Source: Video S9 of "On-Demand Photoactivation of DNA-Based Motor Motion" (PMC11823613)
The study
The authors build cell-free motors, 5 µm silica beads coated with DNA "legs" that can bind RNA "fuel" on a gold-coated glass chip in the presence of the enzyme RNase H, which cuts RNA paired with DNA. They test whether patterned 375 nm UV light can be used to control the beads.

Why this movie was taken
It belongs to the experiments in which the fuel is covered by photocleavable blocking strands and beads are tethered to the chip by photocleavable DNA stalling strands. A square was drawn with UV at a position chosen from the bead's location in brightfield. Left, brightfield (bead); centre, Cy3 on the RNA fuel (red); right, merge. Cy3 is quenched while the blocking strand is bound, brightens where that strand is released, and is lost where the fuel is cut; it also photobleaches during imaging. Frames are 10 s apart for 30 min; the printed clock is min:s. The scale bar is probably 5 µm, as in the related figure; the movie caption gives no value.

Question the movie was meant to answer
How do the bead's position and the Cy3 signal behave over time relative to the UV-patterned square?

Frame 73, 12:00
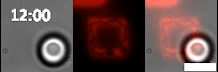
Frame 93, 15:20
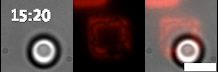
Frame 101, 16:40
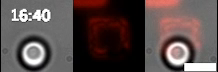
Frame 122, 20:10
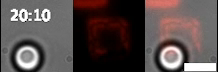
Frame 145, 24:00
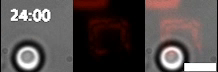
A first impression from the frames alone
The motor makes an outward step of about 0.6 µm just before it arrests. Seen: after running at about 2 µm/min (roughly 0.3 µm per frame interval), the bead wavers, then moves about 0.6 µm sideways in one interval, away from the surviving Cy3, and never moves on. Inference: this may be a different event from rolling. The bead could have lost most of its leg–fuel bonds, made a brief diffusive hop, and been caught where blocking or stalling strands are intact. If so, the unexposed chip would act as a parking zone, and the light pattern would set where motors stop as well as where they run. A slightly long motor step onto a weak outer fuel strip is the plain alternative.

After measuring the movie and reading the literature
One longish last step before a motor stops
One light-guided DNA bead made its longest ten-second move (0.68 µm, the largest of 95) just before it stopped for good in the half-exposed fringe of its track, but none of 40 comparable stops in two other movies ended with a move of 0.6 µm or more, so this is one unusual event and not evidence that motors hop and park.

The bead in this movie runs one lap around the UV-drawn square, wanders in the lower right, crosses the starting side again and stops. The first reader's description of its last move is right. Between frames 105 and 106 the centre moves 0.68 µm, mostly outward, after one step backwards, and then stays within noise for 12.5 minutes. A second matching method gives 0.69 µm, and surface marks barely shift. It is the longest of 95 running steps, 3.5 SD above the others. This is one event in one bead.

The bead did not land on dark chip. Its resting point had about half of the median initial Cy3 of its path, and less than any place it had been before. That some brake and blocking strands remain there is inference.

Is the last step a different kind of event? The decisive test, faster imaging, cannot be run. The tests that could be run do not support it. Of 40 de-duplicated stops in two field movies, none ended with a step of 0.6 µm or more, and one ended with a step above its previous eight. One further bead paused, moved 0.65 µm and was nearly still for about ten frames before moving again. Steps above 0.6 µm occur during running: once earlier in this track, twice in 59 steps on the circle, and in 1.5% of moving intervals in the field movie with the same brake chemistry. Free beads on unexposed chip move a comparable distance in 10 s, so step length cannot separate a hop from rolling. Against the ordinary reading stands the coincidence that the largest of 95 steps was also the last, about 1 in 95 if order is random.

The parking-zone idea has an ordinary core. Where UV does not reach, brake strands hold beads as designed: 94% of intervals there are immobile. But running beads did not arrest more often at low dose (6/981 against 15/2668 windows), low-dose arrests with and without brake strands did not differ detectably (6/981 against 1/501), and most arrests were interior. Beads at intermediate dose were in fact the most mobile. These results also count against weak fuel as the cause of this stop, so I leave its cause open.

The paper's figure of this square ends at 810 s, before the stop, and I found no comment on it in the text. The paper does report stalling at incomplete activation and in local fuel minima. A related burnt-bridge motor shows long dwells on visited ground and large displacements on release.

I judge it most likely an upper-tail step followed by a known kind of stall. A brief hop remains possible at about one in five.

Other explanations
1) Brief loss of leg-fuel bonds, free hop, capture (about 20%). Needed test, faster imaging: cannot be run. For: lowest-dose landing site, a reversal onto ground within 0.32 µm of the first-pass path, unusual step, immediate arrest. Un-braked beads at 0% UV move about 0.3-0.6 µm per 10 s (25th-75th percentile, pixel-quantised; 95th 1.2 µm), so the length fits a hop but also rolling. Against: 0 of 40 other stops ended with a step of 0.6 µm or more.
2) Brake strands make a parking zone outside the pattern. The designed brake is seen: in si_009, 94% of bead-intervals at dose below 0.15 are immobile and 75% at 0.15-0.4. As the cause of arrest of a running motor it is not shown: needed tests came out null (low vs high dose 6/981 vs 15/2668, p=0.81; low dose with vs without brake strands 6/981 vs 1/501, p=0.43, underpowered), and most arrests are interior and also occur without brake strands. UV re-exposure under the arrested bead: cannot be run.
3) Surface defect, bead-specific stickiness or late re-blocking of fuel (about 8%): the authors cite heterogeneity and suspect re-binding of released blocking strands. Cannot be excluded.
4) Tracking, drift or stage artefact (below 2%): excluded by marks and a second method.

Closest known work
Nearest: PMC11823613 (source, opened): same system, stalling at partial activation and fuel minima stated. Left as new: only this single timed event (one bead's largest step before its stop), not a mechanism.
PMC10891099 (Lawnmower, opened at passages): burnt-bridge bead with saltatory motion, long dwells in previously visited regions, and large displacements attributed to release from many bonds; protease on a peptide lawn, and a large step on leaving a stall, not before a final one.
PMC10214370 (influenza on receptor gradients, opened at passages): low receptor density gives faster surface motion and more dissociation; analogous to rival 1.
PMC11273449 (Rolosense, opened at passages): same 5 µm motors stalled by added multivalent links; no pre-stall hop in the passages read.
PMC9228586 (burnt-bridge model): abstract opening only.

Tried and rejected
First template fit failed (vertical coordinate stuck) and was replaced by radial-symmetry tracking. Dose vs step length: no relation (Spearman 0.08, p=0.42). Cy3 under the arrested bead against unvisited fringe of equal initial dose: 15 vs 24 display units at arrest, both fading to near 0; too dim and clipped to judge residual fuel. In the looser, duplicated candidate list the last step beat the previous 8 in 3 of 23 (si_009) and 0 of 37 (si_004), with median ratios to running speed of 0.90 and 0.74; one of the 3 (frame 26, 0.81 µm) is before UV and is not counted. si_004 is a faster system (30.5% of moving steps above 0.6 µm), so its absolute step sizes are not a fair match; its ratios are. When a bead slows over several frames the detector keeps the latest step, which biases last steps short; that would not hide an abrupt long step. The detector was not run on the main movie, although the measured values there meet its limits. The si_002 Brownian estimate uses whole-pixel peaks and capped linking, so it is approximate. Arrest rates are per window, not per independent bead.

